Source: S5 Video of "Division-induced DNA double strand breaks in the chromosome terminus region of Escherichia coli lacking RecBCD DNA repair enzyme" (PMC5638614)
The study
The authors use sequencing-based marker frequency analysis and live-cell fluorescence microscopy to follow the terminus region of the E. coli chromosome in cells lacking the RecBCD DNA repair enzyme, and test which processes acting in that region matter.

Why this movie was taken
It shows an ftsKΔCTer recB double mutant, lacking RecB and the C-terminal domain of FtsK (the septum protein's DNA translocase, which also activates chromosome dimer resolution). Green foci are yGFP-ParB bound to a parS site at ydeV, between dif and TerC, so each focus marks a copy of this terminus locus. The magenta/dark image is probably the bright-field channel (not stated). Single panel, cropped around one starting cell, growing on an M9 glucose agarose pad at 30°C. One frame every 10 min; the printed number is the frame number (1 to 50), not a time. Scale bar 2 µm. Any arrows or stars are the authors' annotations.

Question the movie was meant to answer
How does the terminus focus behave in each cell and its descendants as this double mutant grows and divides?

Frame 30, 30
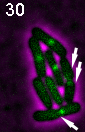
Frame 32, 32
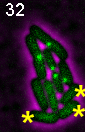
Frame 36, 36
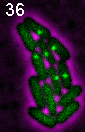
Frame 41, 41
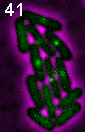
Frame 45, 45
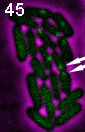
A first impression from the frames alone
Sister terminus loci visibly part across or around the septum, then one disappears. Seen: two arrowed ydeV foci flank the waist at frame 34, and by frame 36 only the lower daughter keeps one, with the upper still focus-free at frame 50. Two arrowed foci flank the right-hand waist at frame 45, and the lower daughter is starred and focus-free at frames 47-48. The faint patches at frame 30 are weaker support. Established: without FtsK's C-terminal domain there is no DNA pump at the septum, and without RecBCD broken ends are poorly repaired or degraded. Inference: the terminus was delivered and then removed, so mis-segregation of both copies to one side does not explain these cases. DNA spanning the septum may be cut and then eroded past ydeV by another nuclease. A hidden return of one locus across the waist within 10-20 min, or a long-lasting out-of-focus locus, is not fully excluded.

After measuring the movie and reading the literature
One daughter loses its terminus mark at division
In bacteria lacking a DNA-break repair enzyme and a DNA pump at the division site, two copies of a chromosome terminus mark were seen on either side of the closing waist in two divisions, and then one daughter lost its copy, which is the paper's own stated result.

The decisive test, whether the missing DNA was cut and eroded, cannot be made from this movie. It has one marker, 10-min steps, and the Methods mention a z-stack only for bright field. What can be tested is whether two copies lay on opposite sides of the waist before one was lost.

That holds in 2 of the 5 divisions marked with one starred daughter. The left-flank pair is the good case: at frame 34 two spots lie about 0.86 um apart, the body narrows to half its width between them, and green falls to background at the neck. Ten minutes later only the lower daughter has a spot, and the upper one measures like focus-less cells in 15 of 16 frames to the end, with frame 38 marginal. The right-hand pair at frame 45 also straddles a neck, 0.54 um apart, but both spots fail detection in dim frame 46 and only a weak one returns. The frame 30 patches are not a spot pair, and the arrowed foci at frames 14 and 22 do not give a measurable pair across a neck.

Separation is not a signature of loss. A top pair that kept both foci was 0.62 um apart at frame 34. Nor does spot brightness exclude both copies ending in one daughter. So loss rather than mis-segregation is the better reading of the left pair, and only a likely one of the right.

Among 5 other movies, S1 and S2 (recB) show two arrowed foci and then one starred daughter. S6 shows one-sided loss without a resolved pair in the frames viewed, S7 shows foci fading with all viewed cells ending focus-less, and S4 (dif, RecB+) shows two-sided loss. The double mutant therefore loses foci in more than one way, as the authors say.

None of this is new. The paper states that the region is lost after replication, at division, in one daughter, marks these events with arrows and stars, and argues from the two-focus frames that replicated DNA is degraded. For this mutant it gives 15.5% of divisions in the text, citing this movie, and 15.8% of 303 in Table 1. Its sequencing shows a terminus dip in the related FtsK ATPase- recB strain. The 2018 follow-up proposes covalently linked sister termini cut by the septum and tests nuclease mutants. The first reader re-derived the published conclusion from the authors' annotations. What remains is a distance measured in two divisions.

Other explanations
1. The locus slips back, so both copies go to one daughter (about 7% left, 13% right). For: 10-min sampling, spots close to the neck. Against: no clear gain in the survivor (1,656 and 2,103 units, two-spot sum 3,431), but a pair keeping both foci varied as much, so this test does not exclude it.
2. Focus hidden, dim or ParB-free (about 4% left, 12% right). For: frame 46, where a spot vanishes and returns; marginal frame 38. Against: 15 of 16 frames at focus-less level on the left.
3. Loss unrelated to the septum, as in S6 frame 32 and S7 (about 4% left, 10% right). Against: timing at division.
4. Dimer guillotining: predicts loss in both daughters, as in S4 and the bottom pair at frame 31. Does not fit these one-sided losses.
5. Unreplicated locus: contradicted by the two spots at frame 34; same argument in the paper.

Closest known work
PMC5638614 (opened): same observation and inference, with this movie as its example. Left over: distances across the neck in two divisions.
PMC5862497 (opened in part): same group, 2018. Two ydeV foci before one-sided loss; mechanism of a broken fork leaving termini covalently linked, the tail cut by the septum and slowly degraded by exonucleases; tests recA, sbcB sbcD, ruvAB and matP ftsK-deltaCter recB. In matP recB the lost focus was always one of the two staying at the septum position. It addresses the nuclease and linkage questions; no 1-min imaging was seen in the parts read.
PMC5391129 and PMC3140498: search abstracts only, background.

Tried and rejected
Frame 30 as a third case: patches only. Frames 14 and 22 as further straddling pairs: not across a neck, or not resolved near the arrows. The frame-22 profile in a check joined the bright spot to a dim peak about 1.2 um away, not shown to be the arrowed sister, so it is not used. Photometry: not decisive. Separation as a predictor of loss: rejected, a pair keeping both foci is also separated. Repeated frames: none.

